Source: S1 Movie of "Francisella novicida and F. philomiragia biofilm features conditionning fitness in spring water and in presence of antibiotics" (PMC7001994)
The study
The authors grow two Francisella bacteria, F. novicida (strain U112) and F. philomiragia (CHUGA-FP47, isolated from a patient), and compare their growth as biofilms, the make-up of the biofilm matrix, and survival with antibiotics or in cold spring water.

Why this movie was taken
It is part of the basic description of the two strains. Bacteria diluted in broth (modified Mueller-Hinton) were kept without agitation at 37°C and 5% CO2 in a chamber on an inverted microscope. Left panel: F. novicida; right panel: F. philomiragia. Both are untreated. The images are DIC (grey, transmitted light), and no stain or fluorescent marker is described. The stated interval is 15 min; the clock at top left of each panel appears to be hours:minutes. The left recording lasts 17 h 50 min and the right 21 h 20 min, so the left panel is black at the end because its recording has stopped. Scale bar 5 µm (printed as 5 µM in the caption).

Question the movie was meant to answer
How do the number, appearance and arrangement of the bacteria in each panel change over time, if at all, and how do the two species compare?

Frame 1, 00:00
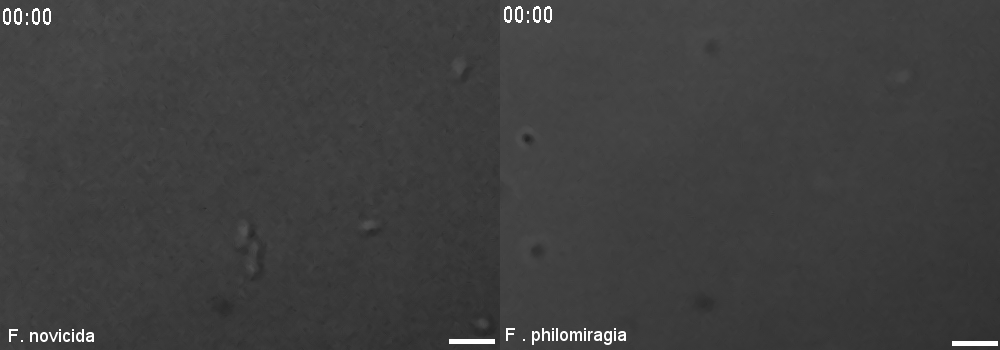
Two species of *Francisella*, small Gram-negative coccobacilli generally regarded as lacking flagella, are beginning static culture in warm broth. Without swimming, cells should reach the bottom mainly by settling and Brownian motion. In bacterial biofilms generally, attached cells divide, daughters stay together, and a secreted matrix binds them into a community. Enzyme treatments in other work point to polysaccharide, protein and DNA in the *F. novicida* matrix [PMC3963990], while loss of its O-antigen or capsule-like complex does not significantly affect its biofilm [PMC6706388]; the second messenger cyclic di-GMP is known to promote biofilm in this species. The movie asks whether the two species colonise the surface at the same pace and build the same architecture. DIC shows cell bodies through refractive differences, but with no stain it cannot identify matrix.

Both populations are still sparse, with no biofilm visible. *F. novicida* has a few separate cells about 2 µm long and one short group of two or three touching cells, either recent sisters or a clump carried over from the inoculum. *F. philomiragia* has only about four isolated cells, some blurred, so probably lying above or below the focal plane and perhaps not yet attached. One frame cannot establish attachment or division.

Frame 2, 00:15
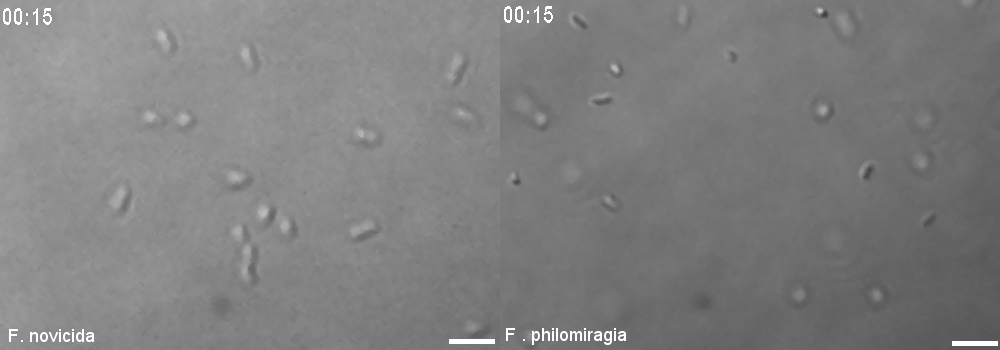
Both populations are gaining cells at the surface, mainly by arrival from the broth. *F. novicida* rises from about six cells to roughly fifteen, and *F. philomiragia* from about four to nearly twenty. Fifteen minutes is too short for growth alone to do this, and many newcomers lie far from any earlier cell, so settling is the likely source; a small focus change could add a few.

The species differ in hold. The original *F. novicida* cells, including the small group, remain in nearly the same places, which suggests they are already attached, probably through surface adhesins. The earlier *F. philomiragia* cells cannot be matched to current positions, and many of its cells are blurred at different heights, so much of this population is probably still drifting or only loosely held. Neither shows colonies yet.

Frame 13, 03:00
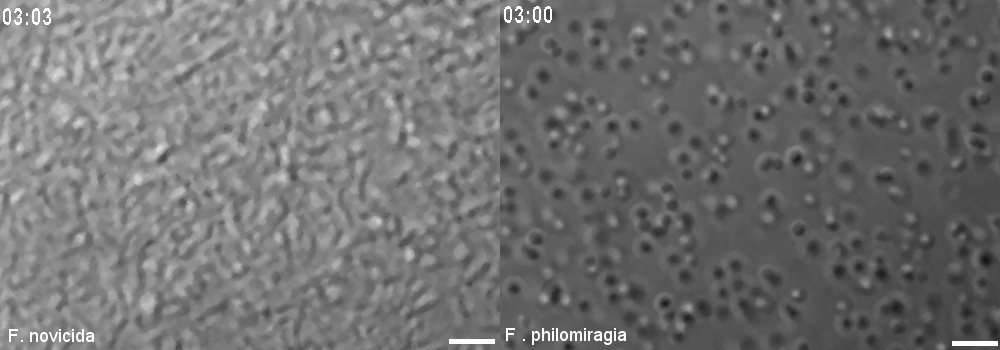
*F. novicida* has gone from scattered founders to a near-confluent layer in about three hours, by growth in place plus arrival. One isolated rod next to the original group holds its place and lengthens from about 3 µm at 00:15 to 7–8 µm at 01:15, showing constrictions, then breaks into angled pieces by 01:45: attached cells are growing and dividing, roughly doubling in an hour. The original group gains rods side by side in the same way. Doubling at that pace from some fifteen founders cannot fill the field, and cells also appeared on bare surface, so arrival contributed heavily. The recording resumes slightly displaced at 02:03 with the same clusters recognisable, less than half the surface covered and large bare patches remaining; by 02:33 most gaps had closed. Overlapping, poorly resolved cells now suggest the layer is beginning to stack, though matrix remains invisible.

*F. philomiragia* also multiplied or accumulated, to well over a hundred cells by 01:30, but stayed dispersed with open gaps. At 01:45 it looked clearly sparser and rounded spots began to replace short rods; numbers recovered by about 02:15. The brightness steps at the same view, so a reset of focus or field is more likely than detachment. No cell keeps its position between views, so weak anchoring is plausible.

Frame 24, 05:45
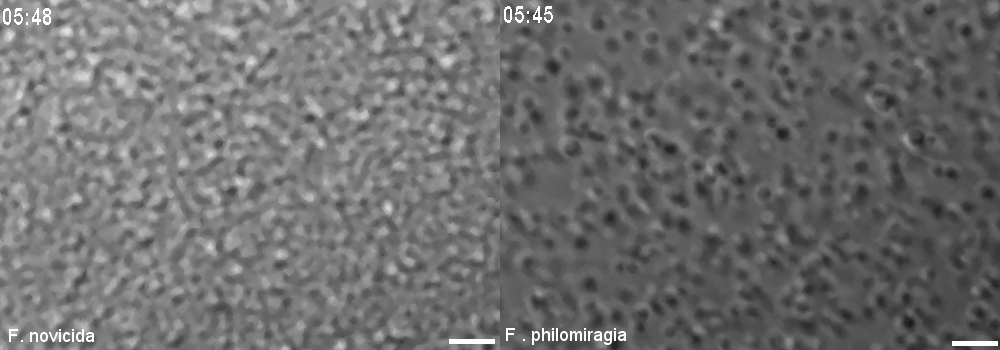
*F. novicida* has run out of bare surface, and its cells are becoming held in place. Until about 04:00 much of the sheet's cell pattern is renewed within 15 minutes (similarity between successive views about 0.5), as expected while cells still divide, settle and push past one another. The match then climbs to more than 0.7 by 05:18–05:45, so rearrangement at this plane is slowing. Over the same hours the texture shifts from interwoven short rods to a more granular packing of rounded profiles. Crowding may be tipping cells upright, or cells may be getting shorter as growth slows; focusing within a thicker layer could look similar. Any further growth must thicken the layer or shed cells into the broth, and coverage can no longer report its rate.

*F. philomiragia* keeps accumulating more slowly, probably through division plus settling. Its gaps shrink unevenly, and by 05:15–05:45 cells are clearly more crowded, many blurred at different heights, but still separate, with open patches. The gaps change position between frames and no lasting microcolony forms, which fits loosely held, rearranging cells. The rounded appearance has persisted since about 02:00, so it is unlikely to be a brief disturbance; upright cells or a lasting focus offset remain possible.

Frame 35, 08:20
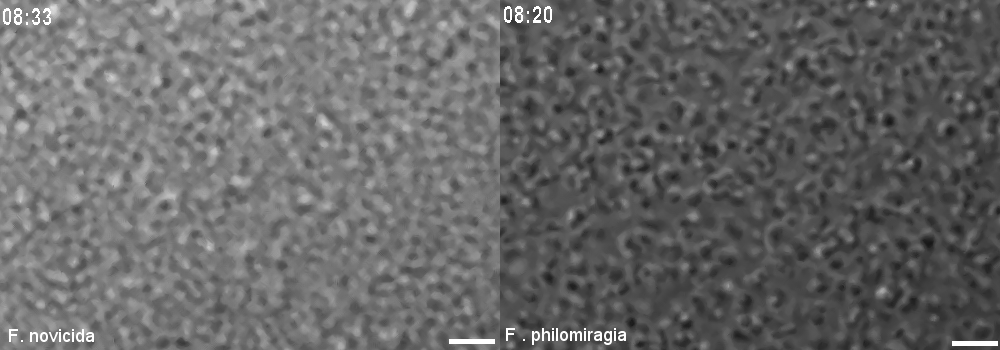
*F. novicida* has settled into a fixed arrangement. From about 06:00 nearly every profile in its closed sheet keeps its place from one view to the next (similarity about 0.88), and the pattern at 06:48 is still largely recognisable at 08:33. Dividing cells in a packed sheet should displace their neighbours, so growth in this plane has probably slowed or moved to layers out of focus; packing, perhaps with matrix, would hold the cells. No gaps or detachment are visible. Outlines soften gradually, as stacking or added matrix could cause, but a slow focus drift could too, so thickening is not proven.

*F. philomiragia* fills its space while remaining mobile. Most of the gain comes early: by 06:30 its cells are clearly more crowded than at 05:45, many touching or overlapping, and the population at 08:20 is only slightly denser, with small open patches left. The view at 07:00 is a little blurrier and the recording resumes at 07:05, so that dip is probably not real loss. No cell or group can be followed to the next view, including side-by-side rods at 07:20 and a tight cluster at 07:50, so groups are probably chance encounters or weakly held sisters. Elongated profiles also reappear among the round ones, which favours rods tilting over a lasting change in cell shape.

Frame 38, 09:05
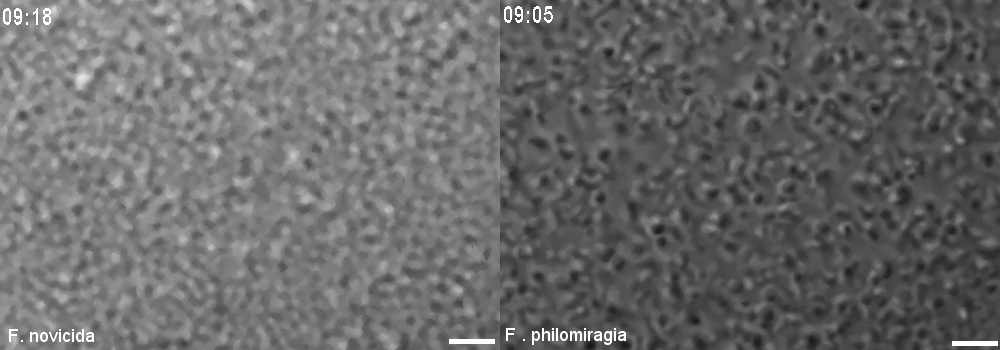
Neither community gains a new level of organisation over these 45 minutes. *F. philomiragia* is reshuffling rather than visibly filling in: its crowding is about the same at 09:05 as at 08:20, and open patches close in one place and appear in another. Even close neighbours cannot be matched from one view to the next, so the cells are probably jostling by Brownian motion and exchanging with those in the broth above. Division may well continue, but the focal layer would not show it if daughters drift away. Sharp, round cells still sit among blurred and elongated ones, as expected for loosely held rods at different heights and tilts. Touching pairs could be sisters or chance neighbours.

*F. novicida* remains a closed sheet with no gap or detachment, and its cells stay locked in place: although outlines are soft, the pattern of profiles at 08:33 is retained almost unchanged to 09:18 apart from small shifts of the whole field. The contrast with *F. philomiragia*, imaged at the same interval, makes retention at the surface the clearest difference between the species here. Whether the layer is still thickening cannot be judged from one plane.

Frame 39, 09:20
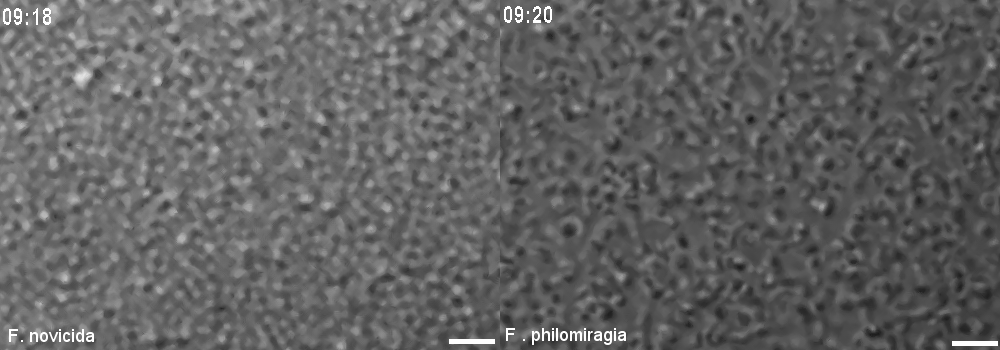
*F. philomiragia* is still rearranging rather than building. Its cells are spread a little more evenly than 15 minutes ago, but the difference is within the earlier fluctuations, so it is not evidence of net growth. The well-separated cells and the close dark pair at 09:05 have no clear counterparts at 09:20. A compact group of about ten cells now sits where there was no such group before, too many to have come from division in 15 minutes, so it probably assembled from drifting cells. Whether it lasts will test whether cells are beginning to stick together. One larger, haloed round profile is probably a cell out of focus, though a swollen cell is possible.

*F. novicida* remains a closed sheet of the same cells: its profiles keep their positions and neighbours across this step. They are now resolved as crisper, tightly packed rounded bodies, but the clock still reads 09:18 and the brightness drops at once, so the sharpening comes from a restart of the recording and not from reorganisation of the layer. The clearer view supports upright or short cells at this plane.

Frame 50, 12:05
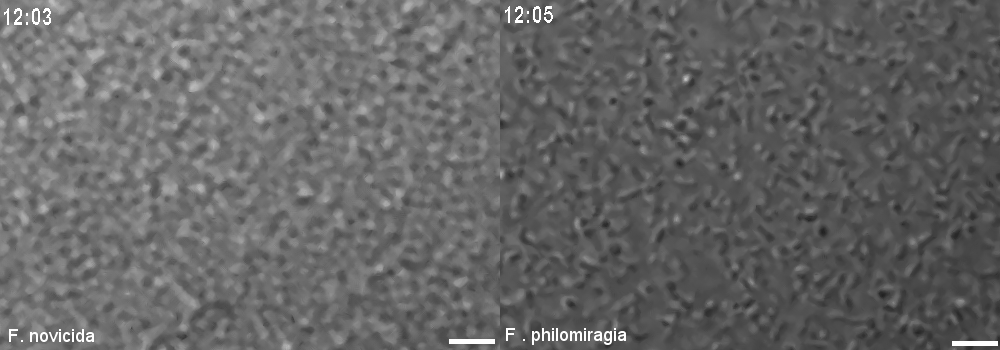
*F. novicida* is a community held in place. The sheet as a whole, not only a few distinctive profiles, keeps its arrangement from 09:18 to 12:03 (similarity about 0.76 across nearly three hours). The whole pattern also shifts together by up to a micrometre as the field drifts, which a fixed optical blemish would not do, so these are real, immobile structures. Tight packing, probably helped by adhesins and matrix, would restrain cells this way, and division at this plane must be too slow to push neighbours apart. A bright, curved body at 09:48 is gone by 10:03 and leaves the sheet undisturbed, so it was probably a loose clump or debris passing over the layer. Outlines are softer by 12:03, so thickening and focus drift remain inseparable.

*F. philomiragia* shows no net gain at this plane and still rearranges: the compact group from 09:20 does not persist, so it was a passing encounter rather than a microcolony. From about 10:50 short rods increasingly replace round profiles, and open patches remain. More cells probably now lie flat, or the focal plane has shifted. Slowing growth or exchange with the broth could explain the plateau; the movie cannot distinguish them.

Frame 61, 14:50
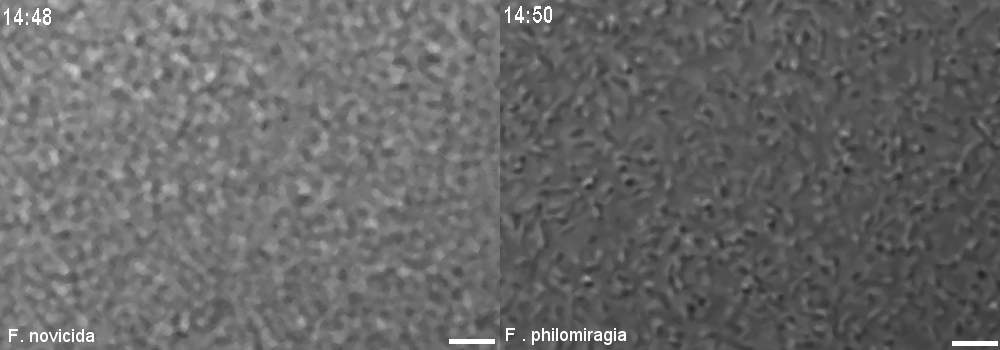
*F. novicida* remains a settled community, with cells in this plane held in place and little sign of growth pushing them apart. The whole pattern of profiles persists from 12:03 to 14:48 (similarity about 0.76), and it is not a fixed optical pattern, because it moves with small drifts of the field. Active division inside a packed sheet should displace neighbours, so growth here has probably slowed or moved to layers outside the focal plane. A slender body about 5 µm long, clear from 12:48 to 13:33, lies where a similar line was already visible around 09:33–10:33. Its surroundings stay matched as it fades after 13:48, so it is probably a filament or end-to-end cells held in the sheet and passing in and out of focus.

*F. philomiragia* still shows no clear net gain and keeps its open patches. Its rods form aligned groups and chain-like strands, notably at 13:50 and again, about 10 µm long, at 14:05, but none can be matched to the next view. They could be sisters not yet separated, filaments or chance alignments; either way, no stable framework has formed at this plane.

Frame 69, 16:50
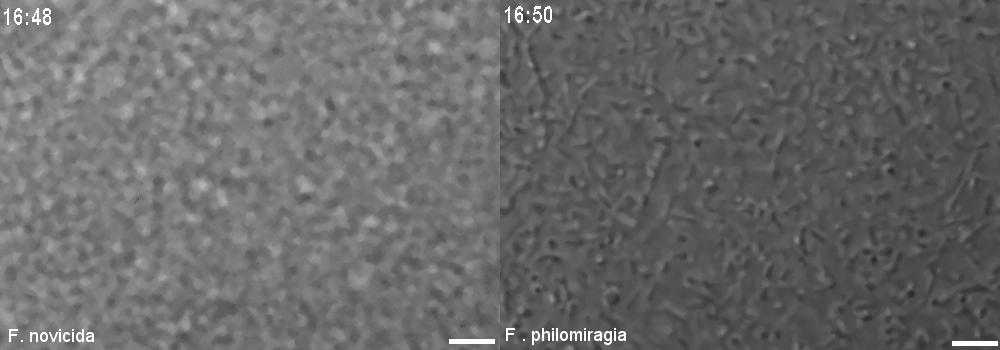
*F. philomiragia* is now repeatedly showing longer bodies among its short rods. Long lines appear at 15:05, a strand of about 10 µm lies there at 15:50, more lie among the cells at 16:35, and by 16:50 several reach roughly 7–9 µm, one with a beaded outline. Beading suggests cells joined end to end, perhaps sisters that have not separated; smoother strands could be filaments whose division has stalled as nutrients run down, or chance alignments. These strands cannot be matched from one view to the next, so lasting cohesion is unproven. Cell number again shows no net gain: the sparse, blurred view at 16:05 recovers by 16:35, as expected from exchange or a focus change rather than lasting loss.

*F. novicida* remains a closed sheet whose cells stay where they were: most of the pattern at 14:48 is still recognisable at 16:48 (similarity about 0.73), even though outlines have become soft. Restraint in this plane has therefore now lasted more than ten hours. A bright patch at 16:33 is gone by 16:48, so it was probably loose material. The softer outlines do not prove thickening.

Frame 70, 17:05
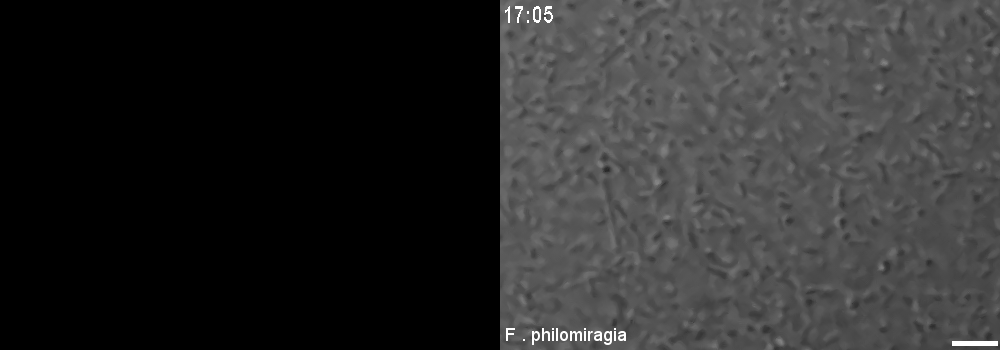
*F. philomiragia* again contains long bodies at 17:05, so they now look like a continuing feature of the population rather than a one-frame alignment. One thin, straight strand is roughly 9 µm long with another lying close beside it, and a curved strand borders a loose group of short rods. None sits where the beaded or straight strands lay at 16:50, so these structures, like the single cells, probably drift or turn instead of being anchored. The smooth, straight one fits a filament whose division has stalled better than a chance row of cells, though unresolved end-to-end sisters remain possible. Most cells are still short rods, crowding is about the same, and open patches persist, so there is no sign of a closed sheet.

*F. novicida* is no longer recorded; the black panel is not loss of the biofilm. Its last view, at 16:48, was still a closed layer, and any later dispersal would go unseen.

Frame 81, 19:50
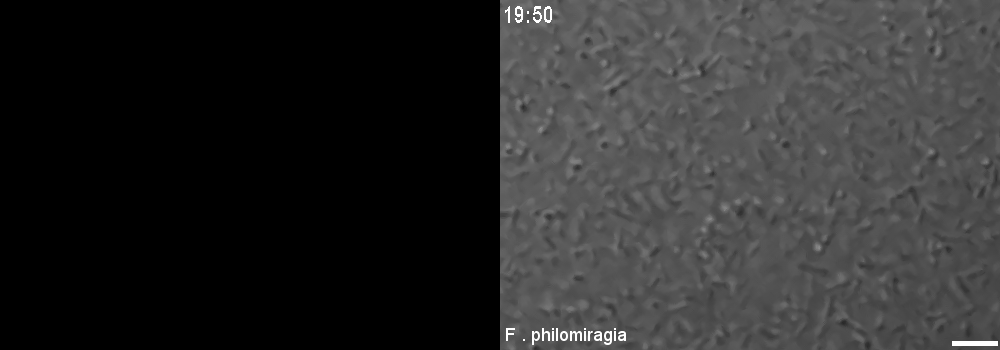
*F. philomiragia* stays a loose, exchanging population through these nearly three hours, with no visible progress toward a closed sheet. Crowding fluctuates without net gain, open patches move, and neighbours cannot be matched between views. Growth has probably slowed, or new cells are drifting into the broth; one focal plane cannot tell these apart.

Its longest bodies of the movie so far appear here. At 17:50 a smooth, curved strand about 20 µm long, some ten times the length of a short rod, lies beside a straight one of about 11 µm. Its continuous outline fits a filament whose division has stalled better than a chance row of cells, though end-to-end sisters with unresolved septa remain possible. Thin strands also lie there at 17:35 and 18:05, curved ones at 18:35 and straight ones at 19:35, whereas none is obvious at 18:20 and short rods dominate at 19:50. The 20 µm strand has no counterpart 15 minutes later. Long forms are therefore probably a persistent minority that drifts or tilts through focus instead of anchoring, although some could have separated into shorter cells.

At 19:50 several rods lie side by side near an arc of rounded profiles. Neither group has a clear counterpart at 19:20, so both are probably temporary assemblies, and lasting cohesion is not shown.

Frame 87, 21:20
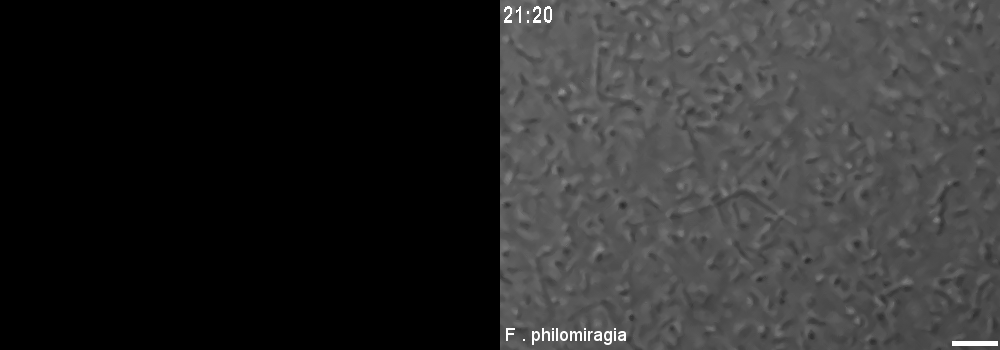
*F. philomiragia* reaches the end of its recording as a crowded but open population, with long bodies again among its short rods. A strand of roughly 10 µm lies there at 20:20, long lines recur at 20:50, few stand out at 21:05, and at 21:20 a bent strand spans about 15 µm, shorter than the one of about 20 µm at 17:50, near a second, angled one. Filaments that keep elongating while division stalls, perhaps under nutrient stress, could produce these, as could unseparated chains; the bend may also be two bodies meeting. Their recurrence supports a minority of long forms, but none can be followed between views, so they do not yet act as a fixed scaffold.

The groups seen at 19:50 do not last, and crowding shows no net gain. *F. novicida* closed its sheet within about three hours and fixed its cells in place by about six, whereas *F. philomiragia* has done neither in over 21 hours at this plane. Weaker retention at the surface is the likeliest difference, though slower growth may contribute and matrix remains untested here.

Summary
Two *Francisella* species colonise the bottom of a still culture in different ways. At 00:00 both are sparse, and by 00:15 cells settling from the broth add to both. *F. novicida* cells hold their places, probably through surface adhesins, and grow there: one isolated rod lengthens from about 3 to 7–8 µm between 00:15 and 01:15 and then breaks up. Division in place and arrivals nearly close the sheet by 03:03. Cells in the sheet still rearrange at first, but from about 06:00 the whole pattern is held from view to view, and much of it remains recognisable to the last view at 16:48. Packing, perhaps with matrix, probably restrains the cells.

*F. philomiragia* accumulates more slowly, becoming crowded between 05:45 and 06:30 and a little more so by 08:20, then shows no clear net gain to 21:20. Its cells cannot be matched between any two views, its groups dissolve and its open patches move, which fits weak retention and exchange with the broth. Long bodies recur among its short rods from about 13:50, the longest about 20 µm at 17:50. Matrix, thickness and viability are not visible here.

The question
The movie answers this partly. Number and arrangement clearly differ: *F. novicida* goes from a few cells (00:00) to a closed sheet (03:03) that becomes immobile by about 06:00 and is still closed at 16:48, whereas *F. philomiragia* becomes crowded but keeps gaps and keeps rearranging (05:45, 09:20, 21:20). Appearance also changes. *F. novicida* shifts from distinct rods to granular packing with softer outlines; *F. philomiragia* shifts from rods to round profiles at about 01:45–02:00, when its recording brightness also steps, and back toward short rods from about 10:50, with long bodies later (15:50, 17:50, 21:20). Tilt and focus could explain much of this. One field and one focal plane per species cannot give population growth rate, thickness or total biomass, or show whether the difference holds across replicates.

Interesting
1. Long *F. philomiragia* bodies, about 7–20 µm (15:50, 16:50, 17:50, 21:20), could be filaments with stalled division or unseparated chains. I am confident that elongated forms recur; the smooth 20 µm strand favours a filament, but septa cannot be seen. Membrane and DNA stains would reveal them, and fresh medium would test nutrient stress.

2. *F. philomiragia* stays crowded without lasting groups or a closed sheet. Weak adhesion is likely, with moderate confidence; slower growth, or cells joining a loose layer above the focal plane, could contribute. Faster imaging with cell tracking, gentle washing, and counts of attached and floating cells would separate these.

3. The *F. novicida* sheet closes about three hours before it stops rearranging (03:03 versus about 06:00), and its cells then keep their neighbours for more than ten hours, although active division should displace them. I am confident that the structures are held, because the pattern drifts with the field instead of staying fixed like an optical mark. Why is uncertain: growth may have slowed or moved to other layers. Confocal stacks of fluorescent cells with a growth reporter would test this, and DNase or polysaccharide-degrading enzymes would test whether matrix holds them.

